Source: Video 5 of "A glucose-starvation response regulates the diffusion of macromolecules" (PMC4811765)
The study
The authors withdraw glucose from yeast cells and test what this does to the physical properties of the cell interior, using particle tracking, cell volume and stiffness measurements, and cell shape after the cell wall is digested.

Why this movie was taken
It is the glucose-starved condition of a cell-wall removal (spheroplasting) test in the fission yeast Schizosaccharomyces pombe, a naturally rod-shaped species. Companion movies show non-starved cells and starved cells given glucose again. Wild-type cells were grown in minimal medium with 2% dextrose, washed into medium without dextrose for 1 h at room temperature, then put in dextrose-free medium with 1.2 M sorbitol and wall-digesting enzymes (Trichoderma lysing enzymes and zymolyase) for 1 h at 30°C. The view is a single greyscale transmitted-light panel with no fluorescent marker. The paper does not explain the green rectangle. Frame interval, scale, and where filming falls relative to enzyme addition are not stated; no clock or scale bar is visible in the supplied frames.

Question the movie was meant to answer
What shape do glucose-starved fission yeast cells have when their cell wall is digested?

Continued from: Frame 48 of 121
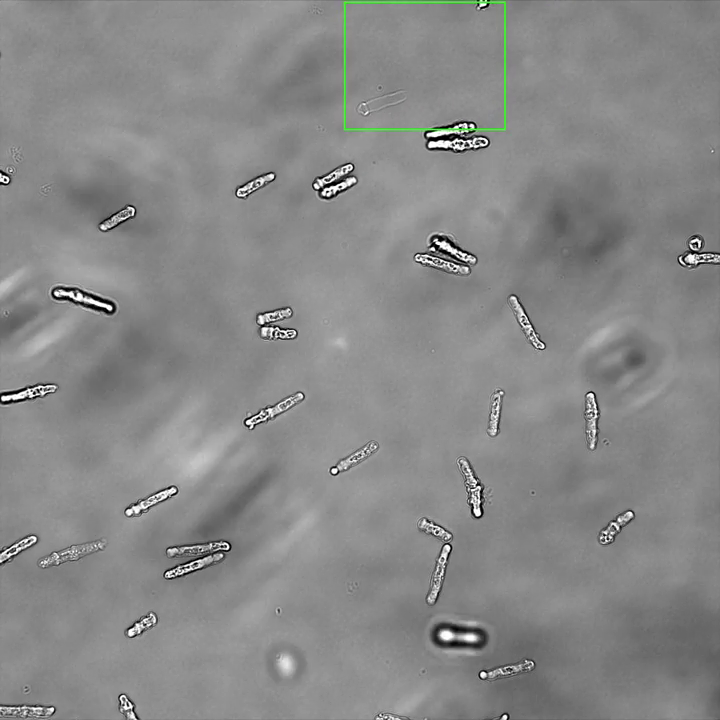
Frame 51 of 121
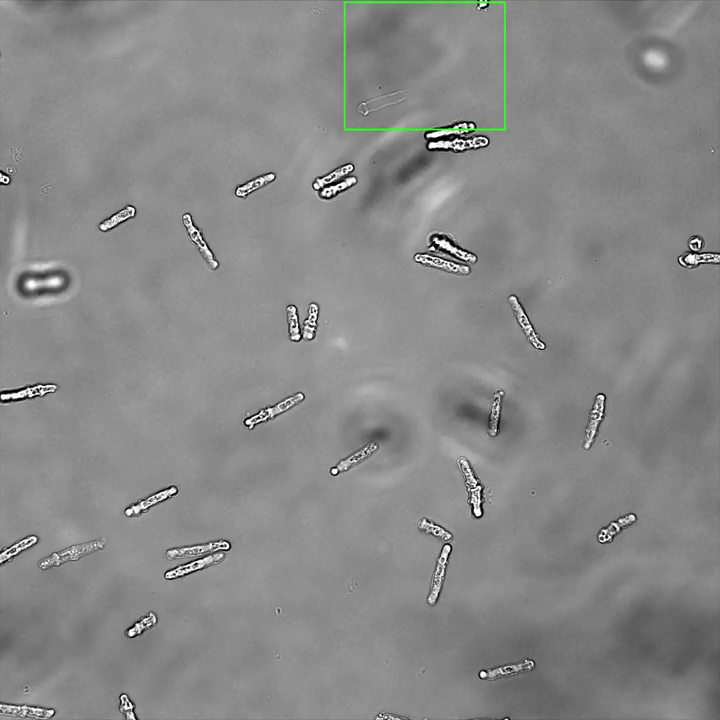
The starved cells still turn as rigid bodies, with no clear new breach, release or rounding. The V-shaped pair swings roughly a quarter turn, mostly by frame 50, and then nearly stops, while the same two ends stay close and the angle between the cells barely changes. Keeping that angle through a fast turn favours a firm link, such as wall material left at a division site, over a loose contact, although strong adhesion would look the same. Drag from the medium probably drives the turn, and the stop suggests the pair has caught on the glass.

A long rod, probably the dark-edged one seen nearby before, settles into focus and turns steeper at about constant length. The lobed rod and the tapered rod near it also reorient slightly without deforming.

Established terminal beads remain about the same size, so outflow still looks stalled. The empty tube persists, so side wall may still be supporting these encased cells, and their stability adds little to the evidence from the freed protoplast.

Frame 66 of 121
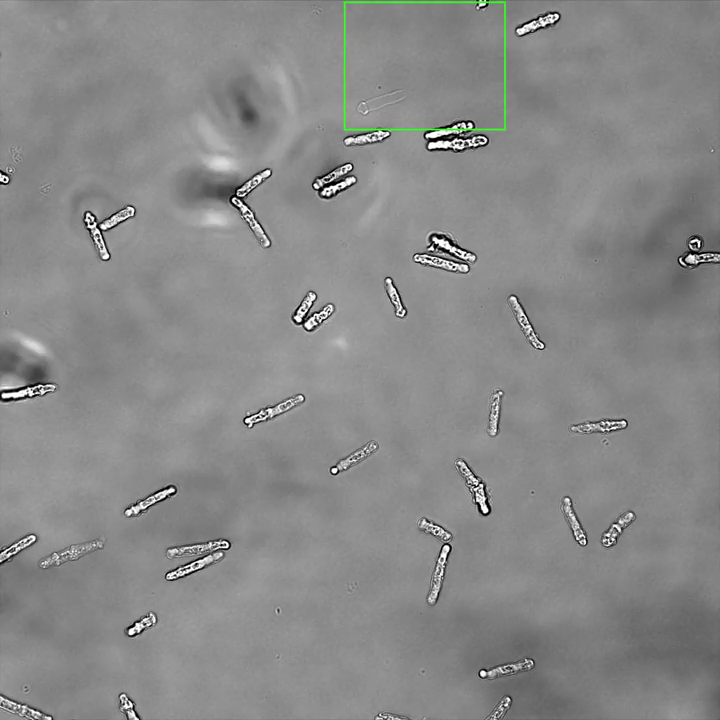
The starved cells settle and collide as rigid rods, with no clear new breach, protoplast release or rounding. At least four more rods come to rest in or near focus, and none arrives as a sphere. That broadens the evidence beyond the first group, though their wall state is unknown. Brief round profiles out of focus are probably rods tumbling end-on.

Cell contacts leave shape intact. The long rod drifts until its tip meets a neighbour's end by frame 53, and the two then stay at a fixed angle. Another arrival, already knobbed at one tip, lodges against a stationary rod by frame 61, so weak adhesion probably holds both pairs. A short rod with a narrowed end passes close to the V-shaped pair, turning without bending or sticking.

The V-shaped pair swings again before stopping by frame 53, so the earlier suggestion that it had caught firmly was premature. The rod crossing the box at frame 59 is a passer-by. The empty wall persists, so surviving side wall may still support encased cells.

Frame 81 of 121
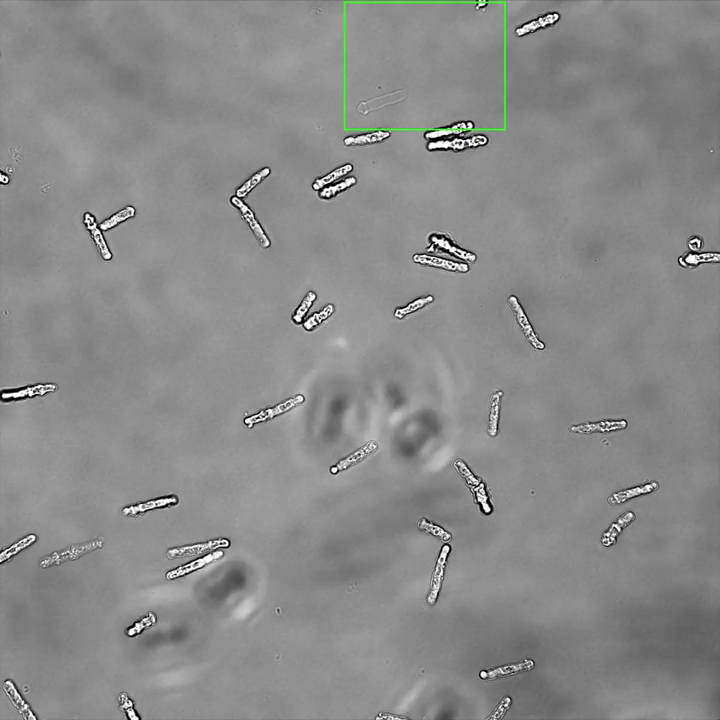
The starved population stays rod-shaped, with no clear new breach, release or rounding. The terminal beads on the central and lower rods keep about the same size, so outflow remains stalled. This could mean that little pressure is left or that the cytoplasm resists flow.

What changes is attachment. The short rod with a narrowed end swings about its broader, knobbed end, mostly by frame 69, then flattens more slowly, so it probably sticks weakly there. Another rod, already drifting in at the start of this stretch, tumbles past a short, lobed neighbour and lodges beside it by frame 69; it then turns shallower without bending, and the small bead on its tip stays in place. Most other cells and joined pairs hardly move, probably because they adhere firmly to the glass.

The blurred profiles drifting past cannot be scored for shape. The empty wall still stands as a tube, now much fainter than just after the release, so its side wall seems to be thinning rather than resisting digestion. The ghost on the left also still has a rod outline, a reminder that wall alone can keep that shape. Continued rod shape in encased cells therefore adds little to the evidence from the freed protoplast.

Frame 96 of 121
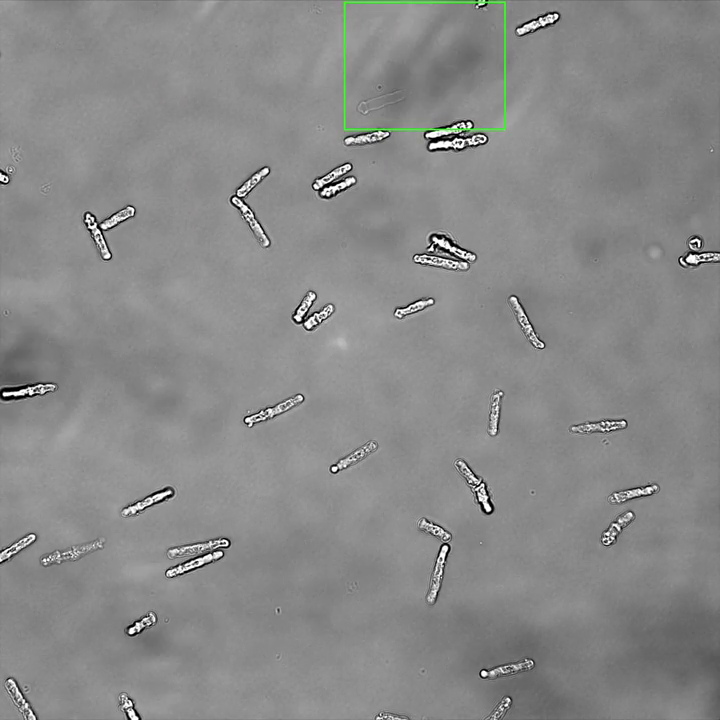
The starved cells have almost stopped moving and still hold their rod shapes, with no clear new breach, release or rounding. Most cells and joined pairs, including the V-shaped pair and the rod resting tip to tip with its short neighbour, keep their positions and angles, so they are probably stuck to the glass. The clearest exception is a rod on the lower left, which turns steeper, mainly by frame 89, without bending or shortening; one end becomes darker-rimmed, probably as it tilts slightly out of focus.

The established terminal beads neither grow appreciably nor detach, so the membrane necks holding them remain intact and outflow still looks stalled. The empty wall also persists as a faint tube, so digestion has not removed this side wall. The encased cells therefore remain a weak test of cytoplasmic stiffness. A compact round profile passing at frame 83 is too far out of focus to tell a rounded protoplast from a rod seen end-on.

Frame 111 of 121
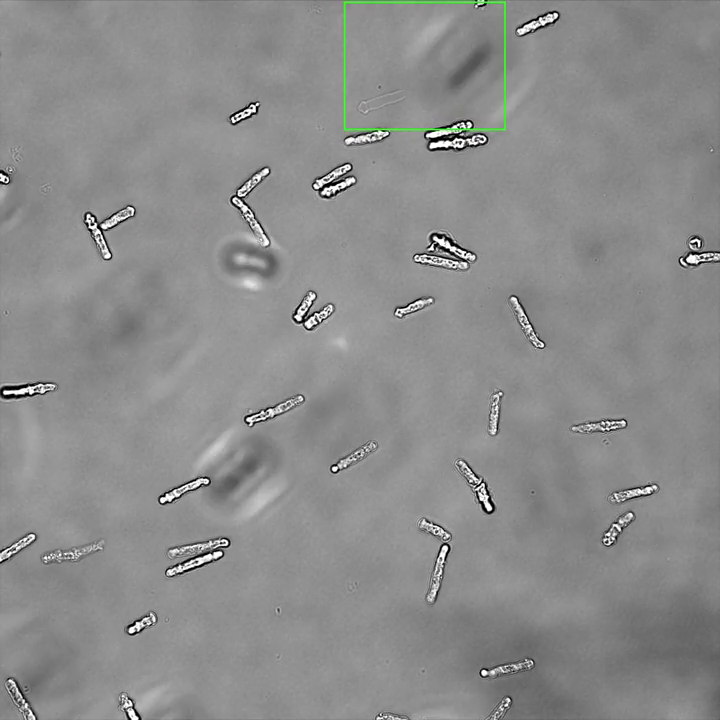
The starved cells that stay in view remain rods, with no clear new breach, release or rounding, and most are now firmly stuck. The lower-left rod, whose end had become dark-rimmed, is an exception. It stays put until about frame 103, then comes loose and slides roughly half a cell length or more toward the upper right. Its length barely changes and the dark rim fades, which supports the earlier tilt explanation over a local change in the cell.

A short rod with a knobbed tip also drifts in, apparently from the left edge after frame 103, and keeps its form while moving in a similar direction. Flow in the medium probably carries both cells.

A pale round profile passes near the central pair at frame 103. It could be a rounded protoplast, released membrane or an out-of-focus particle, so it cannot be counted as rounding. Terminal beads hold their size, and the empty wall persists, so remaining wall may still support the encased cells.

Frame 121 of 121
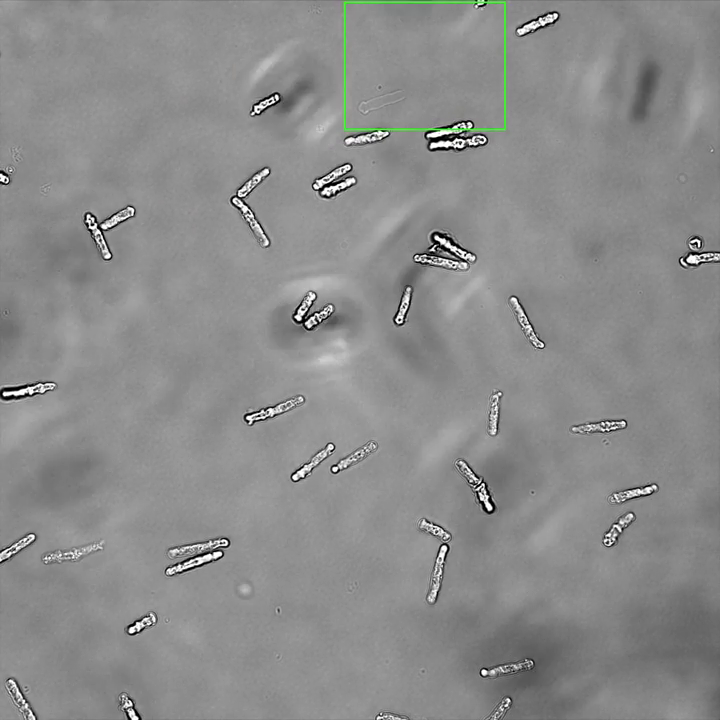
The starved population ends the movie as rods, with no clear new breach, release or rounding among cells in focus. The lower-left rod, already loose, turns steeper by frame 113, slides on and lodges beside the rod with a terminal bead by frame 116, unbent and at about the same length. The short rod near the V-shaped pair swings about its lower end, overshoots around frame 116, then swings partway back, so that end probably stays weakly stuck while drag from the medium turns the rest.

Small pale spheres drifting past could be released membrane vesicles, but their source is not seen.

The empty wall still stands as a tube, but its contrast is only about a third of what it was just after the release, while a speck beside it has not faded, so the enzymes have probably been thinning it all along. The leaked ghost also keeps a rod outline, so shape in encased cells says little about their cytoplasm. The main evidence therefore remains the one protoplast that left its wall and stayed a rod while visible, probably because starved cytoplasm is solid-like enough to resist membrane tension. Attributing this to glucose loss depends on the non-starved and glucose-refed movies.

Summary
The fission yeast wall holds the cell as a rod against turgor. Once wall support is lost, membrane tension should round a fluid protoplast, whereas a solid-like interior could resist. Sorbitol limits water entry and so helps prevent bursting. At frame 1 the in-focus starved cells are rods, some with knobbed or narrowed ends. Between about frames 4 and 12, several gain small round beads at their tips, probably membrane blebs pushed through enzyme-weakened polar wall. Most then stop growing, and the rods behind keep their form. Two cells fail outright: one rod turns granular by frame 9 and stays a faint rod-shaped ghost, and a cell at the top border extrudes a sphere that swells over frames 9–13, then turns granular at frame 14, as if lysed.

The key event comes at frames 13–19. The boxed cell creeps, then slides quickly, out of one end of its wall and drifts off as a rod, leaving an empty tube. A rod that is most likely the same cell lodges near the top border and leaves view soon after frame 41, still unrounded. Through frame 121, other cells drift, collide and stick without rounding, while the empty tube fades but persists. The frame interval is unknown, so these stages cannot be put in minutes.

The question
Glucose-starved fission yeast can stay rod-shaped when freed from their wall. The direct evidence is one protoplast, more than half out at frame 17 and fully out by frame 19, at nearly its original length and width. It left a full-length shell, although a thin residual wall would be invisible. Its later shape, to frame 41, depends on a likely identification from its size and granule pattern.

The other in-focus rods, still present at frame 121, are weaker evidence, because side wall may support them: the ghost shows that a leaked cell can keep a rod outline. The companion movies point the same way. Non-starved cells push out balls at the mouths of their walls and become spheres, with many present by frame 60; the boxed one leaves its empty wall behind. In the refed movie, some starved rods shorten and round into spheres, mostly between frames 40 and 110. In other work, energy-depleted fission yeast also left their wall sheaths as rods, and lowering cytosolic pH alone kept wall-free cells rod-like (PMC4850707).

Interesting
First, the wall opens at tips while side wall is lost only slowly. Beads appear at tips by frame 12, and the shed tube's contrast falls to about a third between frames 20 and 121. Polar wall may be thinner or newer. I am fairly confident of the pattern, not the cause. Staining glucans and marking growing ends before digestion would test it.

Second, starved material can leave either as a sphere or as a rod. The top-border sphere widens from about 12 to 20 pixels (frames 9–13), roughly a four- to five-fold rise in volume, by outflow or water uptake, whereas the boxed cell exits whole. Membrane and fluid may separate from solid-like cytoplasm, or some cells may have stayed fluid. My confidence is moderate. Membrane and cytoplasmic markers, with stepped sorbitol concentrations, could separate these.

Third, the boxed protoplast creeps and then exits rapidly in one piece (frames 13–19), implying that its membrane separated cleanly from the side wall. Residual pressure, wall recoil or sudden loss of adhesion could drive this. The exit is clear, but its force is a guess from one cell. Faster imaging with labelled wall and membrane, at different osmolarities, would help.

